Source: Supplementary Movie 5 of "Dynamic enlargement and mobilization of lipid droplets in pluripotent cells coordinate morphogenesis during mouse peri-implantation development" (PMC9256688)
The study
The authors use mouse embryos and embryonic stem cells (ESCs) grown as 3D spheroids in Matrigel, a model of the early epiblast, to ask how cells handle stored lipid and whether this matters for tissue shape. They compare wild-type cells with cells lacking CIDEA, a protein of the lipid droplet surface.

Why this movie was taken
It is one of two wild-type examples (with Movie 4), to be compared with a CIDEA knockout spheroid (Movie 6). Wild-type ESCs express LifeAct-RFP (red, F-actin); in this paper concentrated F-actin marks the apical domains of spheroids. Lipid droplets were pulse-labelled for 10 min with BODIPY 493/503 (green, neutral lipid) and the dye washed out. Imaging began about 24 h after differentiation was induced. Single panel, live confocal; each frame is described as a maximal projection of a z-stack, one stack every 10 min. No clock is printed. Scale bar 10 µm.

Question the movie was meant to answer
What happens over time to the labelled lipid droplets in a wild-type spheroid, in amount and in position?

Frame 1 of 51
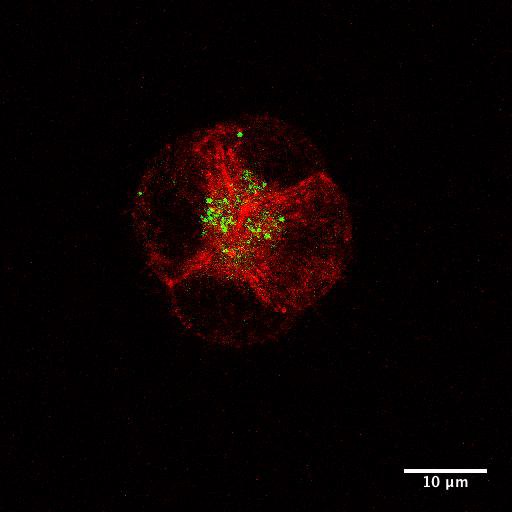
This is a small cluster of mouse pluripotent cells modelling the early epiblast as it leaves naive pluripotency. In such spheroids, Matrigel contacts the outer, basal surfaces and integrin signalling helps orient the cells, so that their apical domains meet in the middle, where a lumen later opens. The cells also carry lipid droplets: neutral-lipid cores under a phospholipid monolayer, which can be consumed by lipolysis or lipophagy, or enlarged when CIDEA drives lipid transfer between touching droplets. The BODIPY pulse marks the existing store, so the movie can follow whether wild-type cells keep, merge, move or lose it.

About four cells are visible, already organised radially in a spheroid roughly 26 µm across. LifeAct is strongest along the cell-cell borders, which converge on a short, dense central streak, probably a nascent shared apical domain; the outer cortex is weaker, and no open lumen is evident. Most droplets sit in several clusters around this centre, probably in the inward-facing cytoplasm of different cells, with the dim outer regions probably holding nuclei. Only a couple lie near the periphery. The droplets are therefore already polarised at the start, although in a projection some may lie above or below the actin they appear to touch.

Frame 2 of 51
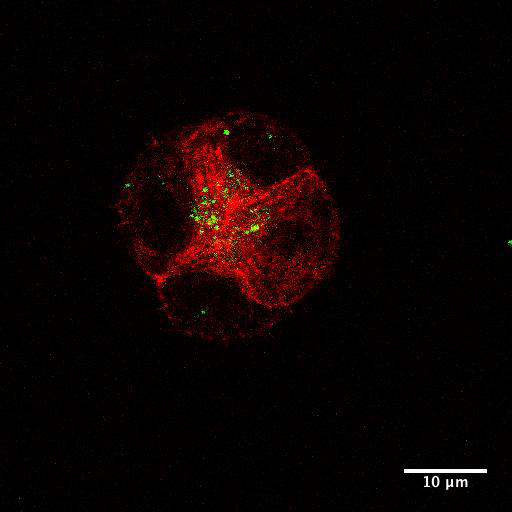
Over these 10 minutes the cells keep the same radial arrangement while their labelled droplets all dim together by about a quarter. The left, upper and right-hand cells' inner pools lose similar fractions, although LifeAct over the whole spheroid is unchanged. So uniform a drop in one interval is more likely a small change in the imaged depth than lipid consumption, which need not strike every cell at once. LifeAct still marks borders converging on the dense central streak, with no lumen opening; its slightly stronger signal on the borders could come from the same shift.

The inner droplet pools stay on the central side of the cells, so their polarity is maintained, perhaps by microtubule transport or tethering to other organelles. In the right-hand cell, scattered droplets give way to fewer puncta and one compact bright patch. This is probably clustering; CIDEA-driven merging is possible, but in adipocyte models complete fusion by lipid transfer can last several hours (PMC4755750), and it cannot be resolved here. Two outer droplets hold their places relative to their cells, while small puncta newly detected in the upper and lower cells may simply have entered the imaged depth.

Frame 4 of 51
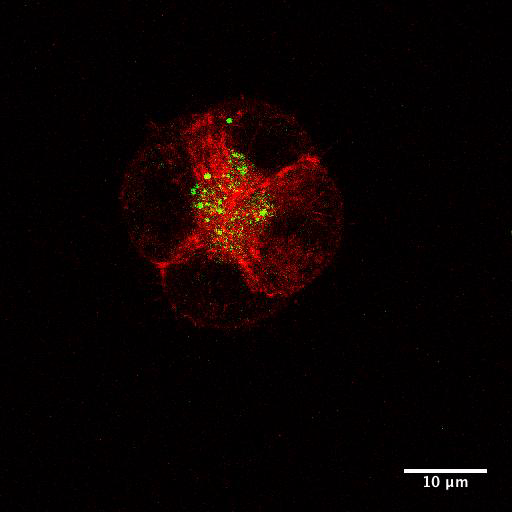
The cells are still holding their neutral-lipid store on the inward-facing side, and droplets there keep rearranging rather than draining away. The upper cell's central pool, faint at the previous note, now shows distinct bright droplets beside the border. Lipid consumption is therefore unlikely to explain that fading; droplets moving into better focus explain the recovery more simply than new synthesis, which a washed-out dye would report poorly. In the right-hand cell the compact patch first separated into several puncta and now shows one prominent spot among smaller ones, so the earlier clustering was at least partly reversible, not demonstrated fusion.

Three of the four peripheral droplets are no longer detected, while the one near the upper cell's outer cortex persists. Inward transport would fit, but no droplet can be tracked to the centre, and they may have left the imaged depth. LifeAct still marks the converging borders and central streak, with no open lumen, so droplet polarity persists without visible change in the shared apical domain.

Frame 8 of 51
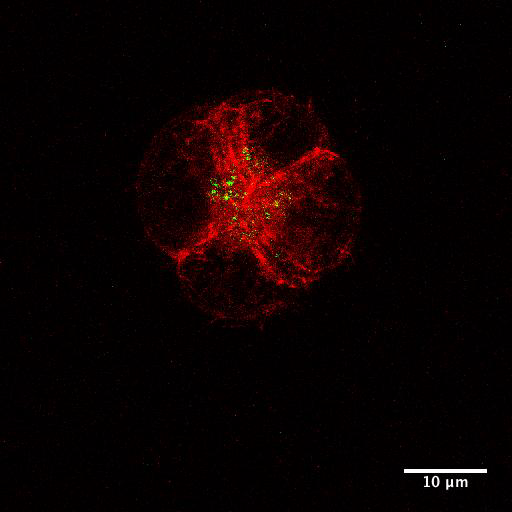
The cells' labelled neutral-lipid signal now falls by about 60 per cent over these 40 minutes, steadily from one interval to the next. Much of the loss is in the dense fine puncta that filled the inner cytoplasm. The right-hand cell keeps its compact bright patch for about 20 minutes, then shows separate puncta and finally only weak ones, while the upper cell's central pool thins; the left cell retains the brightest cluster, yet also loses about half its signal. LifeAct stays equally strong on the borders and central streak, so general loss of focus is unlikely. Lipolysis or lipophagy could be consuming the store, smallest droplets first, but BODIPY bleaching, dye leakage or droplets moving in depth remain possible. My earlier reading that the store was not draining away therefore holds only up to that point.

The remaining droplets are still mostly inward-facing. The bright droplet beside the left-upper border fades in place, and another shows again farther round the upper cell's periphery, where a small one lay in the first half hour, then is lost too. These are probably two droplets, and neither was visibly delivered to the centre. No lumen has opened, so this decline precedes any visible cavity.

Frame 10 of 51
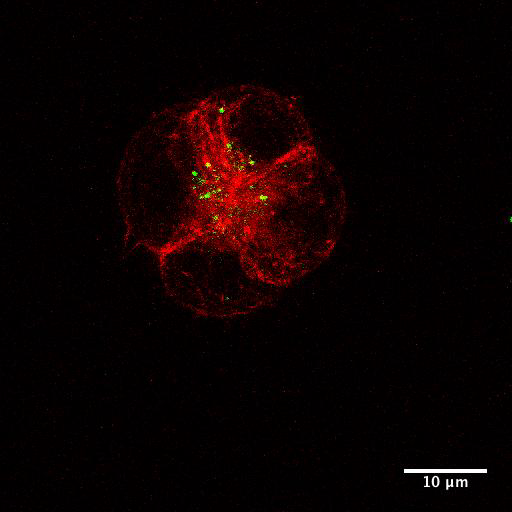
The cells regain only part of the labelled store that was draining: droplet signal rises by about a third within 10 minutes and then holds, but stays just over half of its level an hour earlier. The recovery is in discrete bright droplets. The right-hand cell shows one compact bright patch where it had only weak puncta, and the upper cell's inner pool is distinct again, whereas the dense fine puncta of the first hour do not return. With the dye washed out and too little time for much new synthesis, the bright droplets most likely returned to the imaged depth or regrouped. The missing fine puncta may have been consumed, or may have merged into larger droplets; bleaching and dye leakage could also contribute. The lower border of the right-hand cell blurs at the same time, which supports a small shift in depth or tilt.

Most droplets remain inward-facing. A bright one is again seen far out beside the border between the left and upper cells, at the place where one sat in the first half hour, so it is probably the same droplet back in view. Fainter outer droplets in the upper and lower cells are not reliably trackable. LifeAct still converges on the centre with no lumen, so droplet polarity persists although the store looks smaller.

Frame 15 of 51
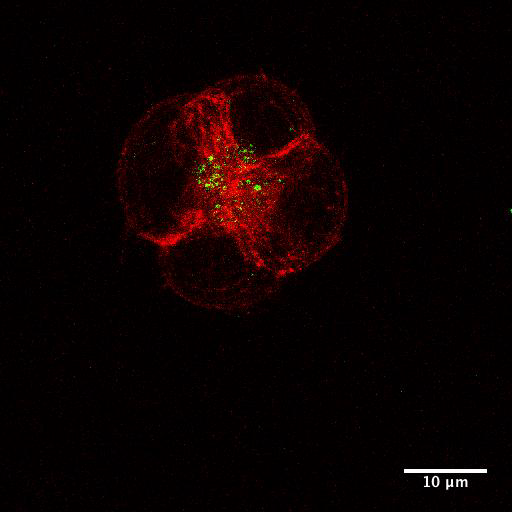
The cells hold their labelled lipid at about half of its starting level over these 50 minutes, neither regaining nor losing more, and keep it on the inward-facing side. By the end fewer droplets lie far out. The left cell holds its pool beside the centre throughout, changing from a few separate bright spots to a tighter group of many puncta. One bright droplet on the side of this pool nearest the upper cell is seen at the same place in almost every frame, so some droplets keep a fixed position for close to an hour while others regroup. The upper cell's inner pool persists as small puncta. The bright outer droplet beside the left-upper border stays there for about 40 minutes, dims in place and is then no longer detected. It was not seen travelling inward, so local consumption or loss from the imaged depth fits better than delivery to the centre.

In the right-hand cell, the compact patch again gives way to weak scattered puncta and a bright spot returns at the end. This repeated cycle favours regrouping or depth changes over stable CIDEA-driven fusion, which should leave a lasting larger droplet. LifeAct still marks the converging borders, with no open lumen, so the early lipid decline has stopped without any visible apical change.

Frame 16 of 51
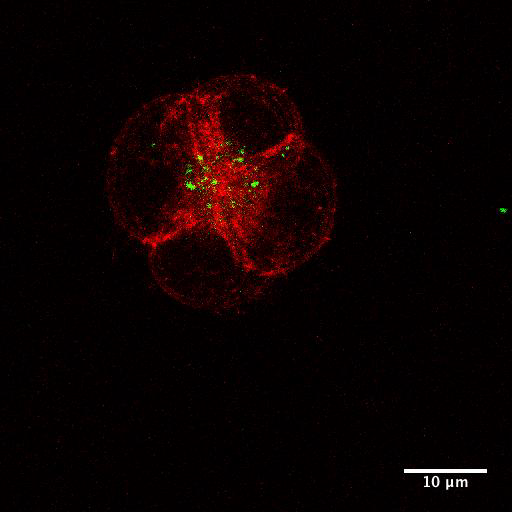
The cells keep their neutral-lipid store centred on the shared inner region, but the droplets within it regroup again over these 10 minutes. In the left cell, the group of many small puncta gives way to one compact bright patch with fewer, more separate spots around it, while the right-hand cell keeps its single bright spot beside the centre. Droplets gathering into a tight cluster would explain this. CIDEA-driven lipid transfer is possible, but the right-hand cell's earlier patches came apart again, so only a lasting large droplet would support it.

Droplets also reappear away from the centre: a pair in the right-hand cell, just beneath the outer end of its border with the upper cell, and a fainter one in the outer part of the left cell. My earlier reading that the distribution was becoming more exclusive was therefore premature. They may have moved outward or entered the imaged depth, since the whole spheroid also shifts slightly. LifeAct shows the same converging borders and no open lumen.

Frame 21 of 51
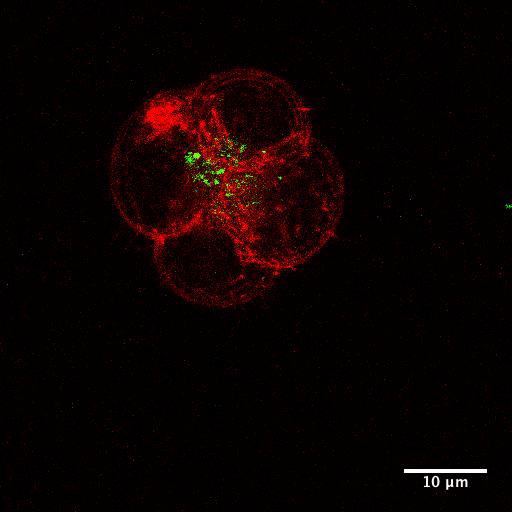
A dense F-actin patch now builds up on the left side of the left-upper border's outer end, away from the shared centre. LifeAct there nearly triples over about 40 minutes, rising in every frame, so this is not flicker. It could be a protrusive or contractile cortical patch, or an off-centre apical-like domain; F-actin alone cannot tell. Rim LifeAct also rises by almost half while the centre dims by a fifth, so the imaged depth is probably shifting toward the outer surfaces, and part of the patch may be cortex coming into view rather than new assembly. No lumen has opened.

The droplets do not follow this actin. The left cell's pool stays beside the centre, though its compact patch breaks into several spots and regroups, again giving no evidence of lasting fusion. The right-hand cell keeps its bright spot for about 40 minutes, then shows only weaker puncta. Outer droplets appear and vanish without a traceable inward path. The remaining inner store therefore persists, with no further loss.

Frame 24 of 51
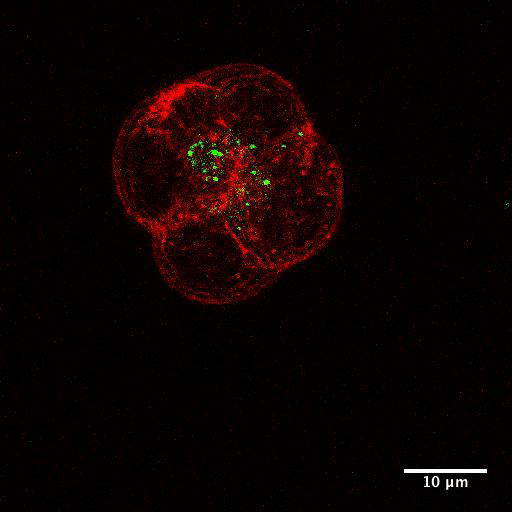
A fifth cell now seems to come into view between the left and upper cells, and the dense F-actin patch caps its outer side. A dark, rounded cell body appears just inside the patch, with an actin border separating it from the left cell, while the patch changes over 30 minutes from a compact clump into a band against the outer cortex. The notch between the left and upper cells fills in at the same time. A change in imaged depth or tilt that exposes a deeper cell and its cortex explains these together; compaction-like spreading or cortical tension, as in embryos, could also smooth the outline, but without myosin or junction markers that is a guess. The patch's outer position makes it a less likely second apical domain. A short dense streak is still visible at the centre. No lumen is open.

The droplets remain around that centre. The left-hand pool loosens into separate spots, partly encircling an unlabelled area. It now lies where the left cell and the fifth cell meet in projection, so either could own it. The right-hand cell regains a bright spot that lasts 10 minutes. Two droplets appear along the upper-right border, but their origin cannot be traced. The store is still being rearranged, without further loss.

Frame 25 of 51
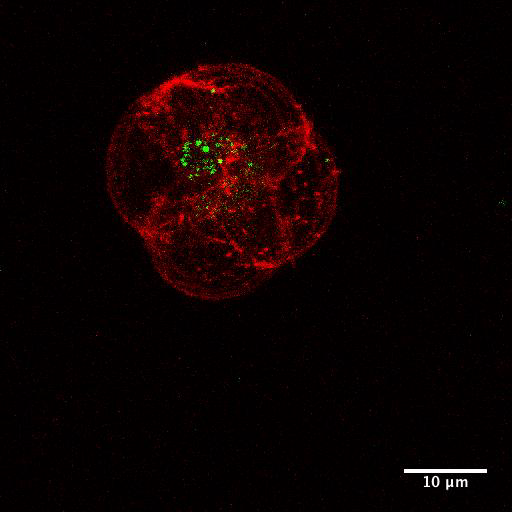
The cells keep their neutral-lipid store beside the centre, and the left-hand droplets now form a more complete ring, about 4 µm across, around a largely unlabelled area with one bright droplet inside its upper edge. An organelle or vesicle could be holding them apart, but this is a guess. The ring lies at the inner end of the newly seen fifth cell, beside the left cell, and no border shows which of the two owns it. LifeAct does not outline the area, so it is unlikely to be an opening lumen. The right-hand cell loses its bright spot and the two droplets along the upper-right border disappear, leaving weak puncta. Its lower border also breaks into short segments, so the spheroid probably tilted or shifted in depth, and this is not good evidence of lipid consumption.

The outer F-actin band persists as a cap over the fifth cell and reaches farther toward the upper cell, while the notch there stays filled. A single droplet appears on the band's inner strand, but one frame cannot show whether actin holds it. The central streak remains, more fragmented.

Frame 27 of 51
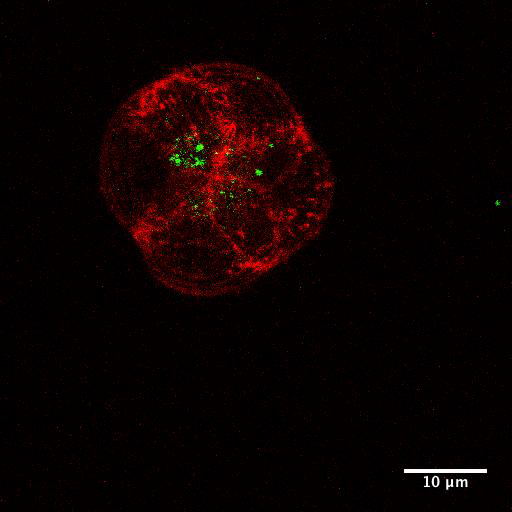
The cells keep their labelled lipid store mostly inward-facing, but the left-hand droplet ring does not last. Within 10 minutes puncta occupy much of its formerly unlabelled area, and by 20 minutes the pool is a few bright clumps among fainter puncta beside the centre. A stable organelle holding the droplets apart, as I suggested, is therefore less likely than transient spacing or tilt. In the right-hand cell, weak puncta give way to one bright spot about 5 µm from the centre, again consistent with regrouping or a depth change rather than shown fusion.

The droplet on the outer actin strand brightens, stays for 10 minutes and is then gone, with no traceable inward path, so actin did not hold it lastingly.

The cortical F-actin band over the fifth cell loosens into a more open, clumpy patch, while the central streak becomes denser and more continuous. The apical actin may be consolidating, but the lower border sharpens too, so improved focus could contribute. No lumen is open.

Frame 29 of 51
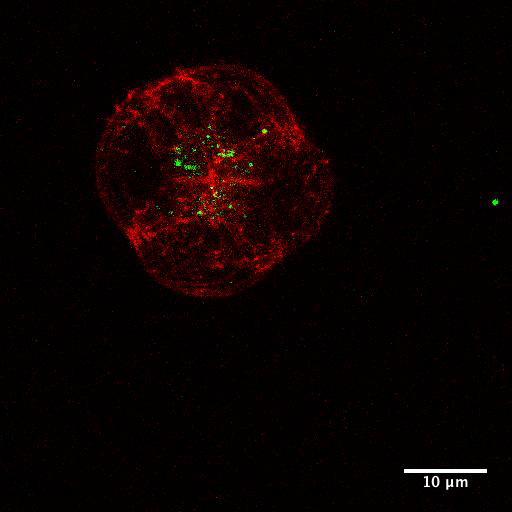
The cells now spread their inward-facing lipid store more evenly around the shared centre, as the dominant left-hand pool shrinks. Within 10 minutes its droplets space out into a ring again, so my last note dismissed that arrangement too quickly; an object holding them apart is possible again, but by 20 minutes only two main clumps and small puncta remain. Meanwhile the right-hand cell's bright spot disappears, a cluster appears just across the central streak and persists, and a bright droplet appears along the upper-right border. Transfer between cells is unlikely, and no paths link these changes.

LifeAct at the centre turns diffuse, then forms a cross with a new transverse line, while the lower-right border and the right-hand cell's surface puncta fade. Tilt or a depth change probably exposes different contacts, so neither lipid consumption nor the apical consolidation I suggested is established. The fifth cell stays visible between the left and upper cells, while the F-actin cap over it breaks up further and its edge becomes jagged, suggesting small protrusions rather than a smoothly tensed cortex. No lumen is open.

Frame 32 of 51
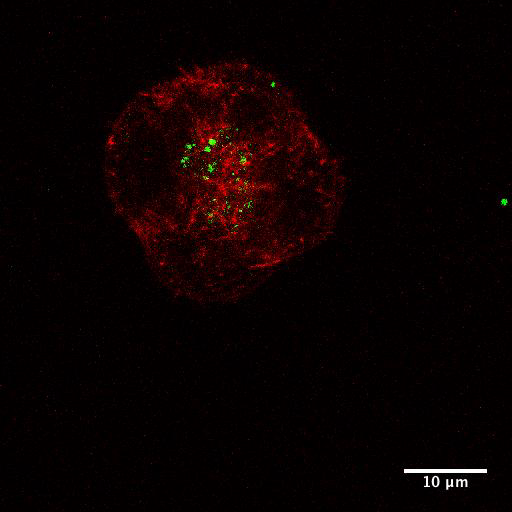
The cells keep a substantial neutral-lipid store beside the centre, so the shrinking left-hand pool and more even spread I described last time did not last. The left-hand droplets encircle a poorly labelled area again within 10 minutes, form a bright arc by 20, and end as several bright droplets still roughly around it. That recurrence over 30 minutes makes an organelle or vesicle holding them apart more plausible, though still a guess. Across the centre, one bright spot gives way to scattered puncta intermingled with actin, so lasting droplet fusion is again not shown. A single droplet appears near the upper cell's outer cortex with no traceable origin.

LifeAct first sharpens into a long central streak, then becomes a broader, looser meshwork, while the cortex breaks into short bundles with fine spikes on the upper cell. Apical actin may be remodelling and basal protrusions forming against Matrigel, but a depth shift toward the surface could give both. No lumen is open.

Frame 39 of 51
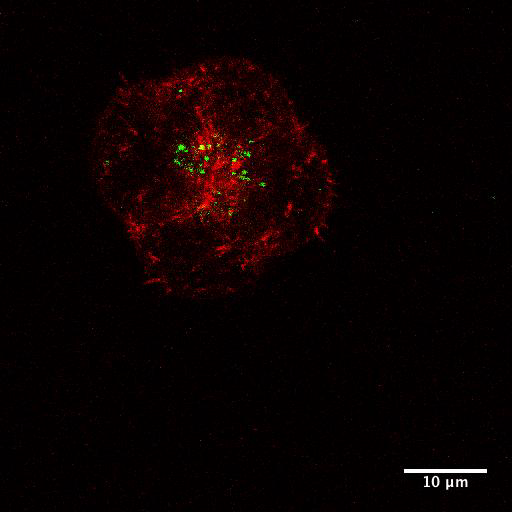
The cells keep their labelled neutral-lipid store around the shared centre for these 70 minutes, and one bright droplet on the inner side of the left-hand pool, beside the central actin, stays in view in every frame of the last 40. It is still under 1 µm across, so it shows a lasting droplet rather than enlargement. The other left-hand droplets stay spaced around a poorly labelled area in most frames, strengthening my guess that an organelle or vesicle separates them. Across the centre, scattered puncta end as several brighter spots on the right-hand cell's inner side, without evidence of lasting fusion. Single droplets show for 10 to 20 minutes near the left and upper cells' outer cortex. One droplet near the left-lower border appears progressively farther out over 20 minutes, about 3.6 µm if it is the same one, then is lost. Movement is thus not exclusively inward.

LifeAct condenses from a loose meshwork into a dense, branching centre, probably the apical domain consolidating, while short bundles and spikes multiply at the outer surface. Protrusions or adhesion-linked bundles against Matrigel are plausible, but a depth shift toward the surface could still reveal the bundles. The left-upper notch partly returns as the fifth cell becomes indistinct, so the earlier smoothing was not stable compaction. No lumen is open.

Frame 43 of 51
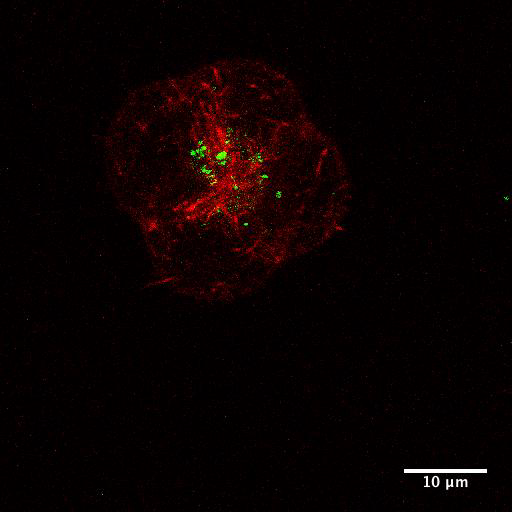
The bright droplet beside the central actin now grows as well as lasting. It is seen at nearly the same place in every frame, so it has persisted for about 80 minutes, and over these 40 its signal nearly doubles while it widens from about 0.6 to 1.1 µm; at the end it is less regular, as if a neighbour had joined it. This is the best support so far for lipid transfer or fusion, which CIDEA could drive, although a tight cluster at this resolution could look the same. The other left-hand droplets still lie around the poorly labelled area. Smaller droplets persist on the right-hand cell's inner side, so the store is retained without further loss.

LifeAct reorganises from a dense, branching centre into longer bundles reaching into the upper cell and along the left-lower border, while many short outer bundles fade. Actin may be shifting toward the apical domain and cell contacts, but a depth shift could contribute. No lumen is open.

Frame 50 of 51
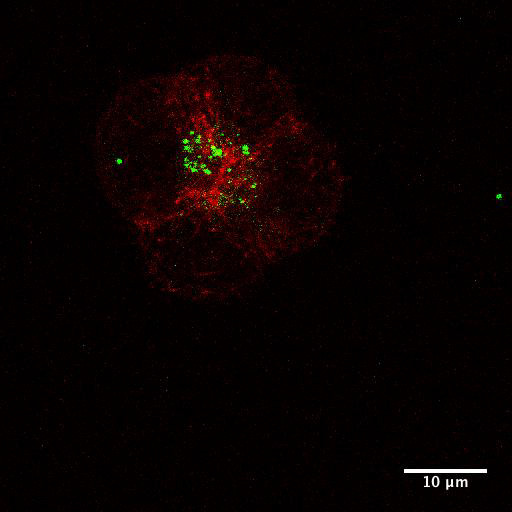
The cells' droplets brighten by about a third over these 70 minutes, although LifeAct fades by about a sixth. The washed-out dye reports new lipid poorly, so droplets better placed in the imaged depth, or fine ones gathered into larger ones, explain this more simply than synthesis. The large inner droplet beside the central actin remains, so it has now lasted roughly 150 minutes. Its outline alternates between compact and lobed, at 0.9 to 1.25 µm across, so closely docked droplets remain as plausible as CIDEA-driven fusion. The surrounding droplets settle into a fairly stable ring, as if held around an organelle or vesicle. Just across the central streak, weak signal becomes one compact droplet that persists for at least 30 minutes.

An outer droplet appears in the left cell within 20 minutes and stays near the cortex for 50, without moving inward. It probably entered the imaged depth, because a particle outside the spheroid brightens simultaneously. The same shift can explain the fading outer bundles, weakening my suggestion that actin moved toward the apical domain. Central LifeAct becomes shorter and grainier, through remodelling, depth change or bleaching, while cell outlines become more lobed. No lumen is open.

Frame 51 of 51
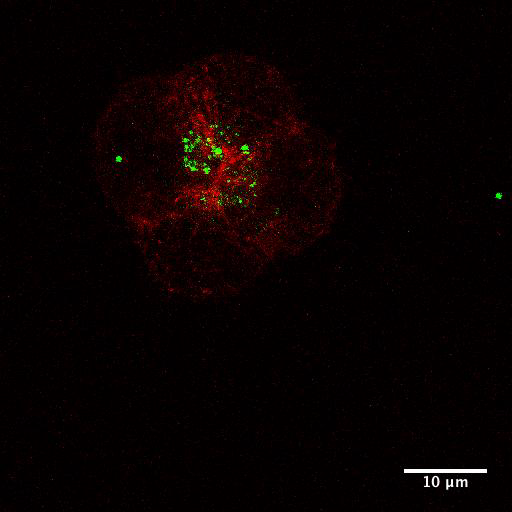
Little changes over these last 10 minutes: the cells end the movie, about 8.3 hours after it began, with their labelled neutral-lipid store still gathered around the shared centre. The large inner droplet becomes more compact again and has now lasted about 160 minutes. The droplet across the central streak also persists, with a small neighbour beside it. Long-lived larger droplets fit CIDEA-driven lipid transfer, but tight docking could look the same, so only comparison with the knockout could tie them to CIDEA. The left-hand ring keeps its open middle while its lower droplets regroup, and the left cell's outer droplet stays near the cortex.

LifeAct forms a more continuous central streak again, so bleaching alone does not explain the graininess I noted last time. No lumen is open. Overall, droplet signal ends at about 85 to 90 per cent of its starting level after falling to about 40 per cent in the second hour, and more of it sits in discrete bright droplets. Its mean distance from the centre, about 4 µm, is the same as at the start. This spheroid thus retains and rearranges an inward-biased store that was already polarised; sustained inward transport is not shown, and the early fall may have been partly consumption.

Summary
These epiblast-like cells orient against Matrigel so that their apical sides, rich in F-actin, meet at the centre. They store neutral lipid in droplets that can be consumed, moved or merged. At the start, about four cells already share a central LifeAct streak, with most BODIPY-labelled droplets on their inner sides. From 0.5 to 1.2 h droplet signal falls by about 60 per cent while LifeAct holds; much of the loss is in fine puncta. It then recovers only to about half to two thirds of its starting level, mainly as discrete droplets, until it rises to about 85–90 per cent after 7 h. A dense outer F-actin patch builds up by about 3.3 h and flattens by 3.8 h, when a fifth cell seems to come into view beneath it, and breaks up by 4.7 h. Left-hand droplets form a recurring ring from about 3.8 h. Central actin loosens at 5.2 h, is dense and branching by 6.3 h, and persists to the end while LifeAct overall drops by nearly half. One inner droplet is traceable from about 5.7 h and enlarges from about 6.5 h, by CIDEA-driven lipid transfer or tight docking. No lumen opens.

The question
The movie answers partly. The wild-type cells retain much of their labelled lipid after an early, partly reversed fall (frames 1, 8, 10 and 51), and it stays biased toward the shared actin-rich centre. The bias exists at frame 1, and the droplets' mean distance from the centre is about 4 µm at both ends, so the movie shows that it is maintained, not how it arose; no droplet was traced from the periphery to the centre. Outer droplets come and go, and one remains near the left cell's cortex at the end. The companion wild-type spheroid (Movie 4) does shift inward: its mean droplet distance falls from about 7.2 to 5.7 µm in 4.3 h. Late frames here (43–51) show larger, longer-lasting inner droplets, suggesting enlargement. Amount is less certain, because depth shifts change brightness. In the CIDEA-knockout spheroid (Movie 6), droplet signal falls to about a fifth within 1.5 h with steady LifeAct, a deeper early loss than here, and its droplets never gather centrally. That fits a protective role for CIDEA, but the knockout starts with fewer droplets, some signal returns later, and it is one spheroid.

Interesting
The left-hand droplets repeatedly encircle a poorly labelled area about 4 µm wide (frames 25, 28, 32 and 51). A Golgi–centrosome region, lysosome or vesicle carrying apical cargo could hold them apart; in polarising epiblast the Golgi does become subapical (PMC3991392). I am moderately sure of the ring, but its cause, and whether it belongs to the left or the fifth cell, are guesses. Live markers for Golgi, Rab11, LAMP1 and cell membranes, with full z-stacks, would test this.

The outer F-actin patch forms, flattens and disperses in about two hours, as a fifth cell seems to emerge between the left and upper cells and the notch there fills, then partly returns. I am fairly sure the patch is real, but tilt or depth change may have revealed part of it; contraction, spreading or a short-lived misplaced apical domain could also explain it. Full z-stacks with myosin and podocalyxin reporters, and ROCK or Arp2/3 inhibition, could separate these.

The fine puncta fade within the first 70 minutes and do not return as a dense population, while larger droplets persist. Small droplets may be consumed first, or feed lipid into larger ones through CIDEA. I am fairly sure of the fall and unsure of its cause. Segmenting droplets in 3D with a lipase inhibitor, in wild-type and knockout cells, would test it.

